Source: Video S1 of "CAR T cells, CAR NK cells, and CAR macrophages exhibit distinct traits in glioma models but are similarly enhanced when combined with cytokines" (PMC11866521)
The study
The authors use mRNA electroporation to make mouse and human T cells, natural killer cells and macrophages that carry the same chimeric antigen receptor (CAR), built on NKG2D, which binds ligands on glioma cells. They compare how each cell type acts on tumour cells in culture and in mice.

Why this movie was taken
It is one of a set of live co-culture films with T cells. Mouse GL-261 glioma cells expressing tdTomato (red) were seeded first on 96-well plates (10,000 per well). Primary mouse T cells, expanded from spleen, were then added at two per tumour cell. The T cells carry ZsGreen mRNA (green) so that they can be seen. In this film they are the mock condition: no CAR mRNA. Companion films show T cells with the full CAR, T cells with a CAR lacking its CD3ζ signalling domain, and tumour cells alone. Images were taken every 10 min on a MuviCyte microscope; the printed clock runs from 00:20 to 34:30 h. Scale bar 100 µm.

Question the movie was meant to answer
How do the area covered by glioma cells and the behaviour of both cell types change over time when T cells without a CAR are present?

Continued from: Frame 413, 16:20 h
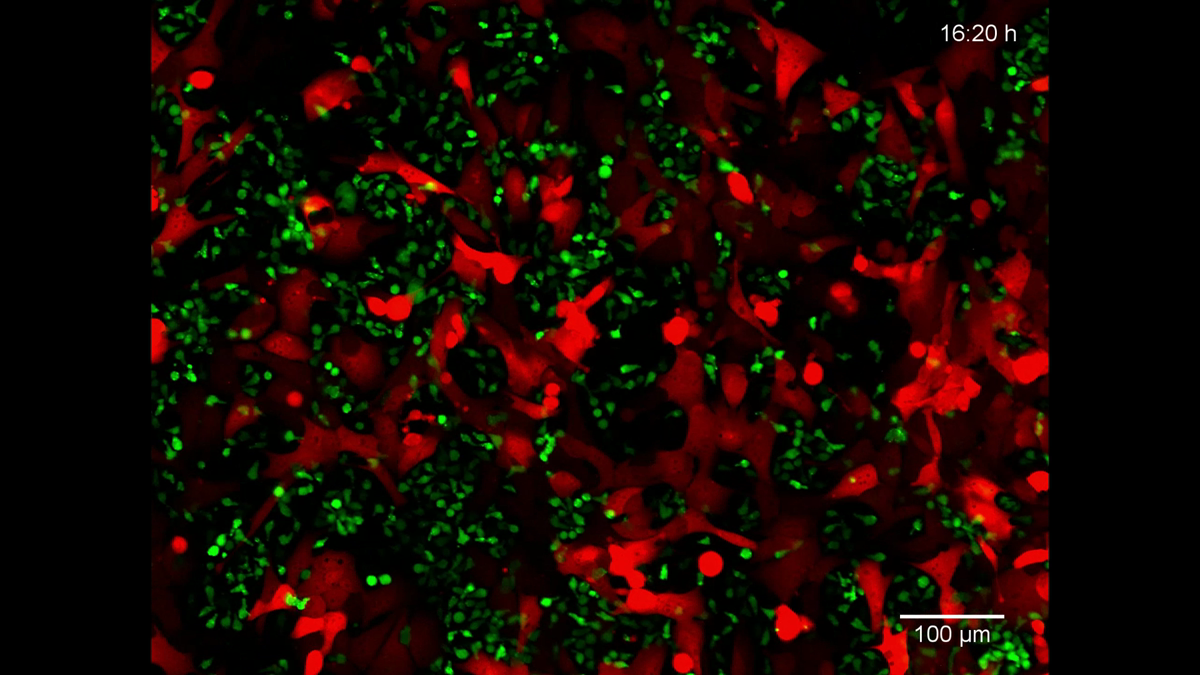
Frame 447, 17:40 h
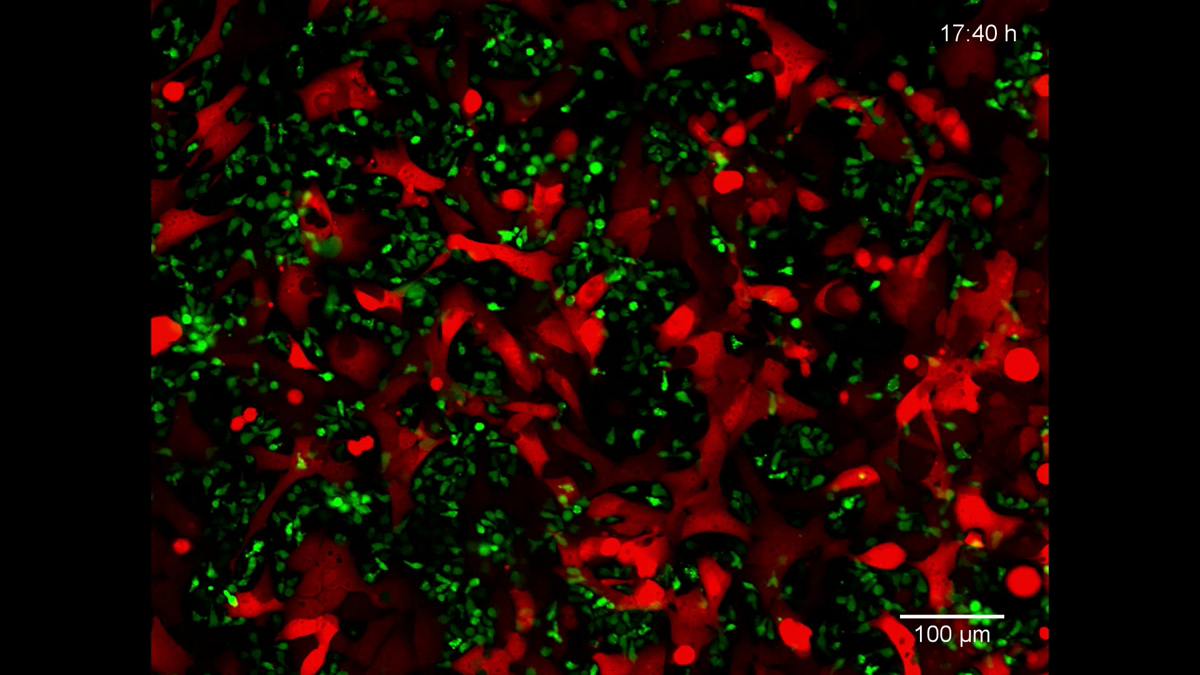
The glioma cells are dividing at several sites, while one probably dies with no obvious T-cell attack. Toward the upper right, a round cell becomes a pair at 17:00 h that stays double while elongating. Left of centre, one round cell is two separate bodies at 17:20 h, and another, round at 17:20–17:30 h, is two-bodied at 17:40 h. All three have T cells in the surroundings, so contact does not prevent cytokinesis. The pieces left of centre seen at 16:20 h have rejoined a spread cell by 16:50 h.

Right of the central sheet, a smooth round cell splits into two or three beads by 16:30–16:40 h, becomes a cluster by 16:50 h and is smaller and ragged at 17:40 h. This fits apoptotic blebbing with few T cells close by, so intrinsic or plating stress is as likely as a lethal hit; earlier recoveries still argue for caution.

The bottom-centre cell I suspected of entering mitosis looks two-lobed at 16:40 h, elongates by 17:10–17:20 h and spreads by 17:40 h. It is viable, but no separate daughters confirm division. Two large, smooth round cells at the right edge are new mitotic candidates.

T cells crawl into the formerly almost empty central pocket. The ring-bearing cell's cap closes around its dark cavity again, favouring a persistent vacuole or enclosed unlabelled body over collapse.

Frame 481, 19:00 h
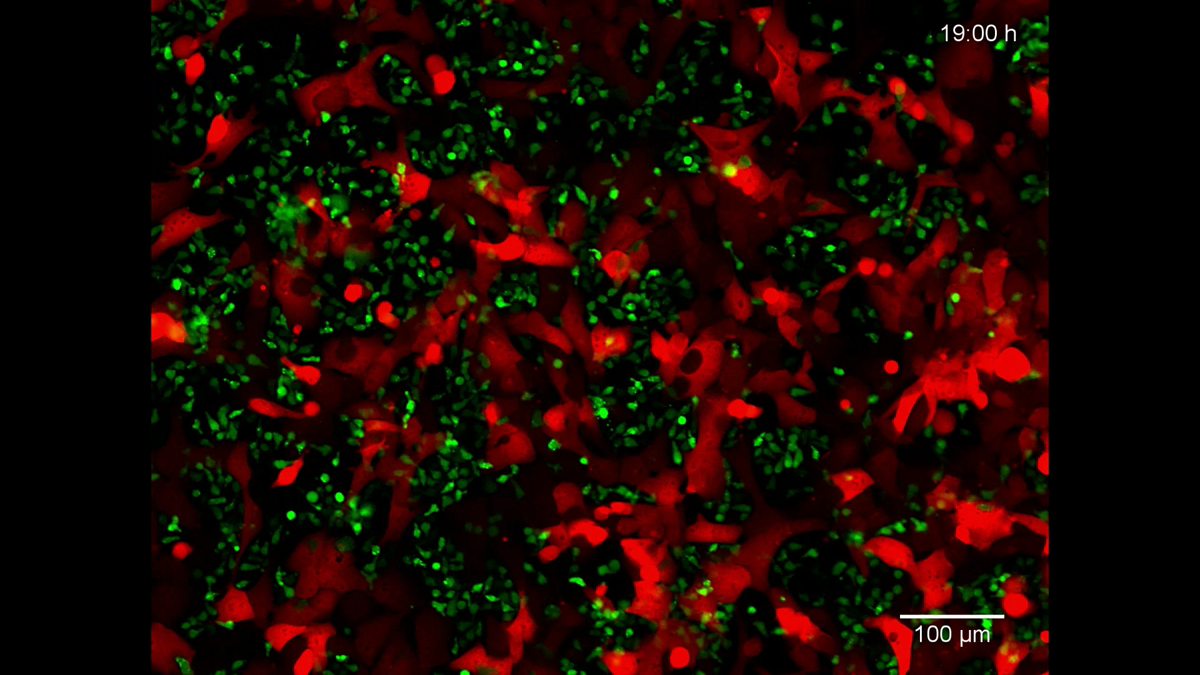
The glioma network is under tension and parts at several junctions, while its cells still divide and T cells move into the openings without clear lysis. Near the centre, two neighbouring glioma cells stretch into an end-to-end cord by 18:20 h, then part between 18:30 and 18:40 h. Both shorten into compact, whole bodies with T cells overlying them, and T cells fill the space between. Actomyosin pulling against weakening adhesion probably explains this rapid recoil; T-cell contact may contribute. The bright patch near the bottom centre also breaks into blocks, so network loss is not confined to one site.

Below the centre, two neighbours divide in turn. One, rounded out of the branched sheet by 18:20 h, is two bodies at 18:40 h, and both flatten by 19:00 h. The other, still round at 18:40 h, lengthens and cleaves by 18:50–19:00 h. The roughly 20 min from sphere to two bodies and the prompt respreading are what healthy mitosis gives.

Elsewhere, upper right of centre, the rounded pair resolves into a broad, flat cell above a bright body that remains intact with a T cell attached. The ring-bearing cell loses its ring by about 18:20 h as T cells gather there, weakening my persistent-vacuole reading.

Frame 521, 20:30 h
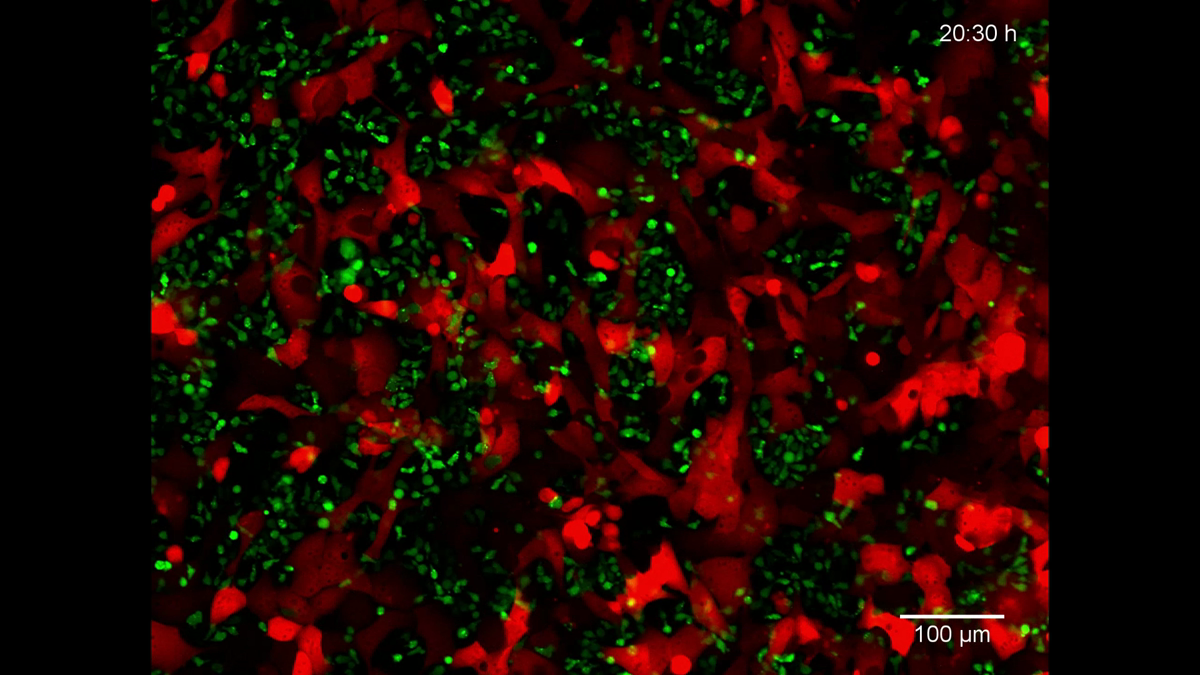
The glioma network keeps alternating between connection and retraction. In the upper centre, the compact bodies left by the last break reconnect into a branched sheet by 19:40 h, which supports recoil of living cells. Between 20:10 and 20:30 h that sheet withdraws, leaving a strand between two openings. The openings are nearly free of T cells, so actomyosin tension explains this better than a local T-cell attack.

The cleaving cell below the centre resolves into two adjacent bodies at 19:10 h. The right-hand one has flattened by about 19:50 h and the left-hand one follows by 20:30 h, so here division yields two visible, viable daughters in the presence of T cells.

T-cell contact still does not predict loss. A T cell lies along one central glioma cell throughout, and its host stays spread. Upper right of centre, the contacted bright body flattens. From about 19:40 h two round T cells sit on it where one was clear before, either a division or a second arrival.

One large cell near the right edge stays round throughout, which weakens its mitotic reading. A lumpy cluster at bottom centre could be blebbing or grouped rounded cells. Elsewhere, a broadening column and T-cell-filled pockets show continued spreading and migration.

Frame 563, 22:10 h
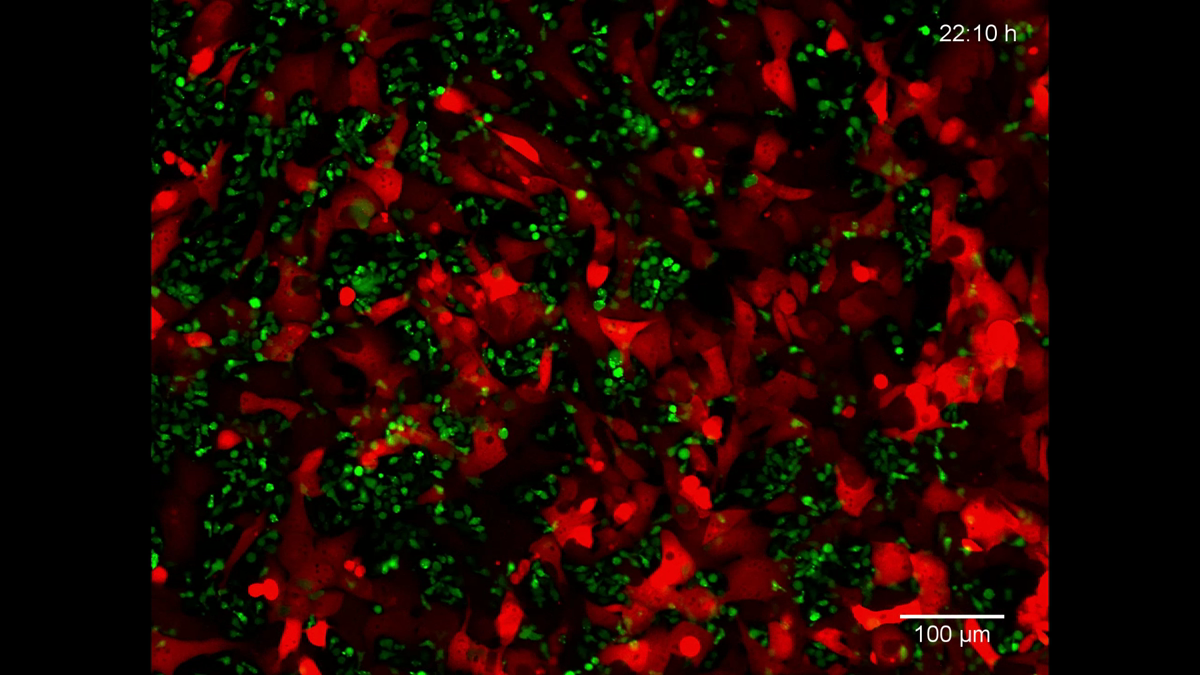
The glioma cells are still proliferating. In the lower left, one rounds by 21:00 h, gains a second body at 21:30 h and is a clear pair at 21:40–22:00 h, the sequence expected of mitosis and cytokinesis. Right of the bottom centre, a tumour cell within a broad column rounds by 20:50 h, stays smooth until 21:20 h and shows two side-by-side lobes at 21:30 h, but is one body again at 21:40 h. Incomplete cytokinesis, overlapping daughters or a passing shape change could explain that. Just below, a flat cell contracts from 21:30 h and is two-lobed at 22:10 h, a possible division. T cells surround all three.

The bottom-centre cluster separates into beads around 20:50–21:00 h, but its main body then extends arms and remains spread at 22:10 h. This favours grouped, reversibly rounded living cells over death. In the upper centre, the retracted sheet broadens back over its openings, supporting tension-driven recoil.

T cells keep moving and pack the pockets; one leaves a column-shaped glioma cell below the centre by 21:20 h, and that cell stays spread. No T-cell-linked lysis is evident.

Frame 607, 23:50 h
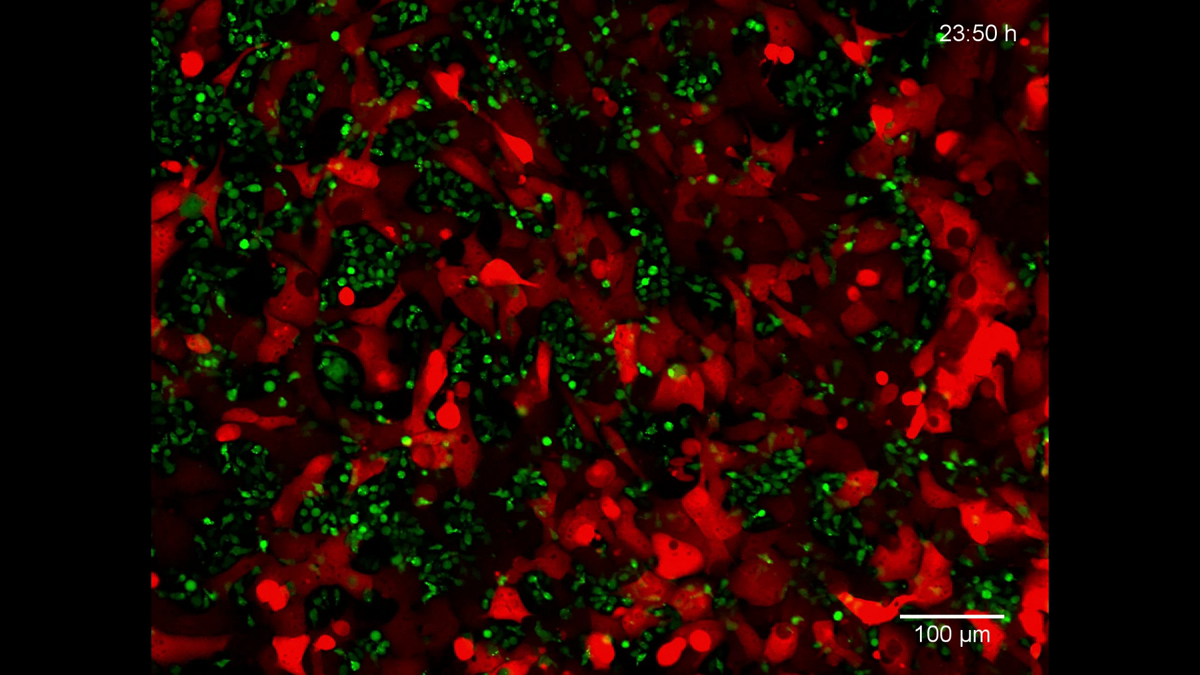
The glioma network is again breaking under tension while its cells stay alive. Left of centre, glioma cells form a cord down to the sheet below, then part between 23:00 and 23:20 h. One shortens into a thick column and another rounds into a teardrop, both whole at 23:50 h. T cells surround the gap, but recoil by actomyosin tension needs no lethal hit.

Near the upper right, a long glioma cell compacts by 23:00 h, is round at 23:20–23:40 h and two-bodied at 23:50 h, a probable division. Right of the bottom centre, the cell that was briefly cleft respreads into a column and fades into its neighbours by 22:40 h, with no separate daughters resolved. The large round cell near the right edge flattens into a broad sheet, so it was viable.

Below and right of centre, rounded tumour bodies look like ragged pieces in a T-cell-containing pocket at 23:50 h. Death, including CAR-independent killing, is possible, but earlier recoveries call for follow-up.

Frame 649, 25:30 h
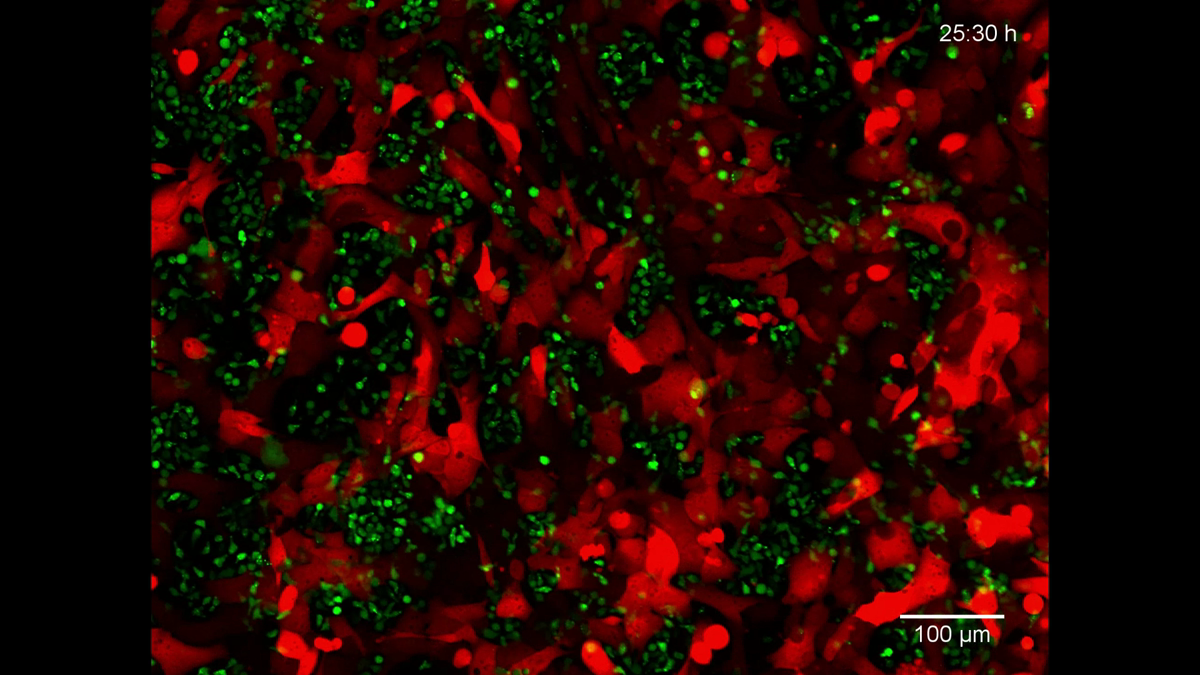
The glioma cells keep recovering from retraction and probably dividing, while T cells gather in the spaces between them. The left-of-centre teardrop cell shortens until about 24:50 h, then reconnects and spreads into a broad sheet by 25:30 h, so its earlier rounding was reversible. The upper-right pair also flattens, as respreading daughters would.

Right of bottom centre, two neighbouring cells round in turn, at 24:40 and 24:50 h, and lie close together at 25:10 h, so their pairing is not itself a division. The later one widens into two lobes at 25:20 h and elongates by 25:30 h, a probable division, while the other flattens. Another cell, in the T-cell pocket right of centre, rounds by 24:20 h but turns into ragged pieces by 25:10–25:30 h; division, blebbing or a CAR-independent hit could explain that.

A ZsGreen-bright T cell stays over one central glioma cell throughout, yet its host broadens, which argues against an effective lethal synapse there. The ragged bodies I flagged in the pocket just below disappear from it by 24:40 h as T cells fill it. They may have rejoined the neighbouring column or been lost, so death remains unproven.

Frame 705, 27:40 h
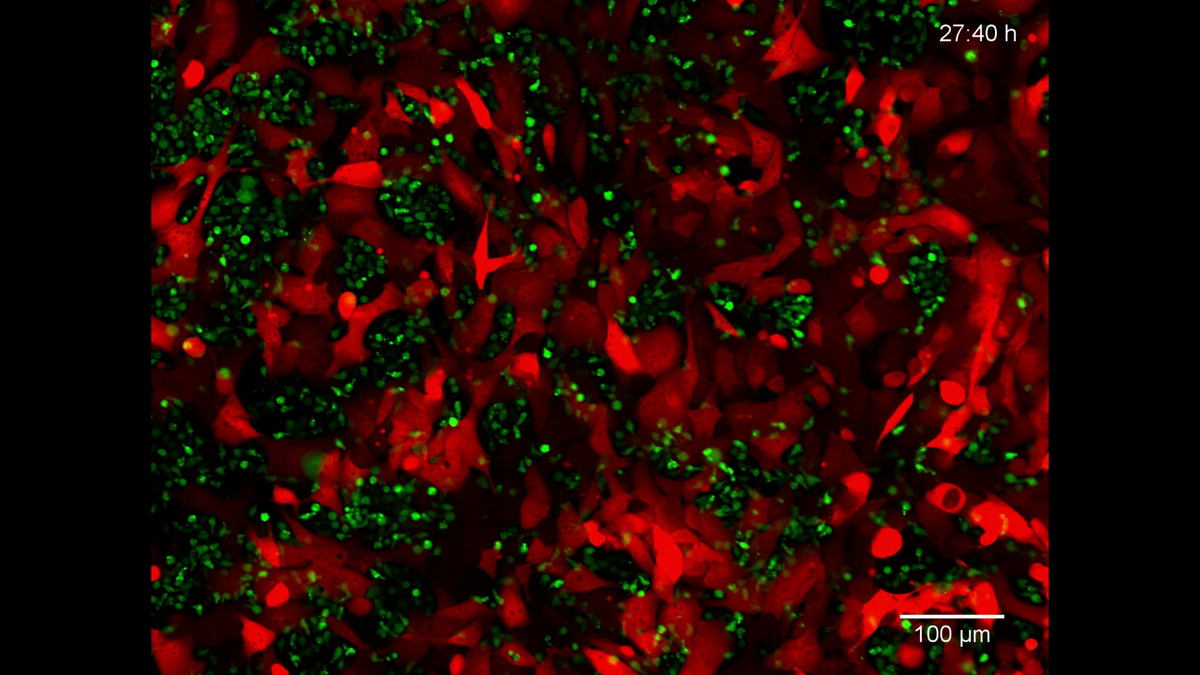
The glioma cells keep dividing and remodelling a nearly continuous layer, and several ambiguous bodies now resolve as viable. Below and right of centre, a cell round at 26:10 h is two separate bodies at 26:20 h, and both flatten within the next half-hour, as daughters would. Left of centre, a large round tumour cell becomes two-bodied at 26:10 h and the two stay stacked to 26:40 h, another probable division.

The ragged pieces in the T-cell pocket right of centre become a lengthening spindle and a smaller compact body, so division or reversible blebbing fits better than a lethal hit, even with T cells packed around them. The ZsGreen-bright T cell on the central glioma cell drifts off its lower edge by 27:20 h, leaving its host spread, which again argues against an effective lethal synapse.

At the lower right, a flat cell rounds into a smooth body between 27:20 and 27:40 h, a new mitotic candidate, although tension-driven retraction is possible. Near the right edge, a small round cell looks beaded at 25:50 h and is gone by 26:10 h, with few T cells touching it; intrinsic death or detachment would fit. The broad sheet beside it narrows into a cord by 26:30 h.

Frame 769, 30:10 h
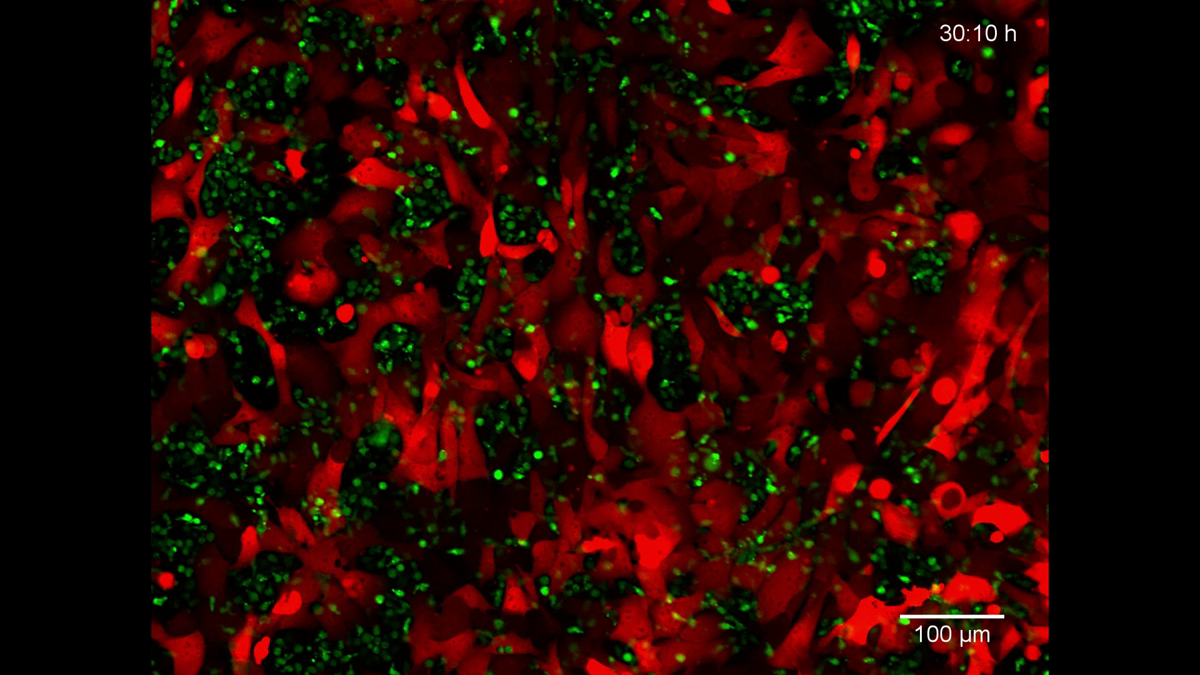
The glioma cells keep dividing, rounding and respreading within a nearly confluent layer, and T cells follow into the space they vacate. In the centre, a broad cell contracts into a smooth sphere by 28:10 h, is two bodies at 28:40 h, which press together again at 28:50 h, and stands as a column beside its bright neighbour by 29:40 h. Division is likely, even with T cells lining the pocket it opened, though I cannot tell both daughters apart in the column.

Left of centre, another contraction exposes an almost T-cell-free gap at 28:10–28:20 h. T cells enter it by 28:50 h, so here they follow the retraction rather than cause it.

The lower-right mitotic candidate pulls upward, with ragged strands below it. By 29:20 h two bodies are present; one stays round while the other flattens. This could be division with unequal respreading or a second cell emerging, but not lysis. A neighbouring round cell stays spherical throughout, arguing against ordinary mitosis. The nearby ring-shaped cell keeps its dark cavity, probably a vacuole or engulfed unlabelled cell.

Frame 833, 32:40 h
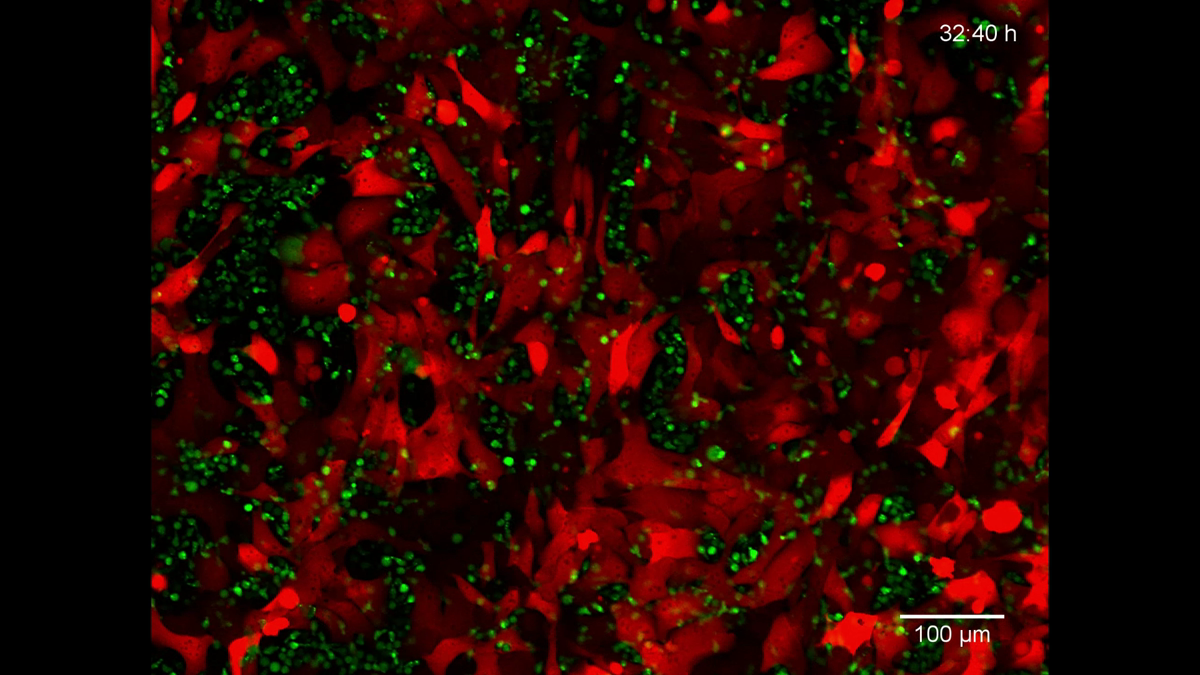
The glioma cells are still dividing and re-adhering in a nearly confluent layer, with no T-cell-linked lysis. In the upper left, a block-like cell is round by 30:40 h, stays so through 31:20 h and is notched at 31:50 h; elongated bodies lie there at 32:40 h. That fits mitosis and respreading, though I cannot assign the daughters. Below it, a C-shaped cell closes around its central hole by protrusion, while a nearby smooth tumour sphere stays round throughout, too long for ordinary mitosis.

The spindle beside the oval T-cell pocket loses its lower anchorage, trails a thin strand at 31:20 h and is a compact, intact block by 31:50 h, as expected of contractile recoil.

Two larger, diffuse ZsGreen-bearing cells crawl here, possibly spleen-derived macrophages, blasts or out-of-focus T cells. A gap opens beside one from 32:10 h, but causation is unproven. At the lower right, the ring-shaped cell flattens and its cavity shrinks, so it is viable.

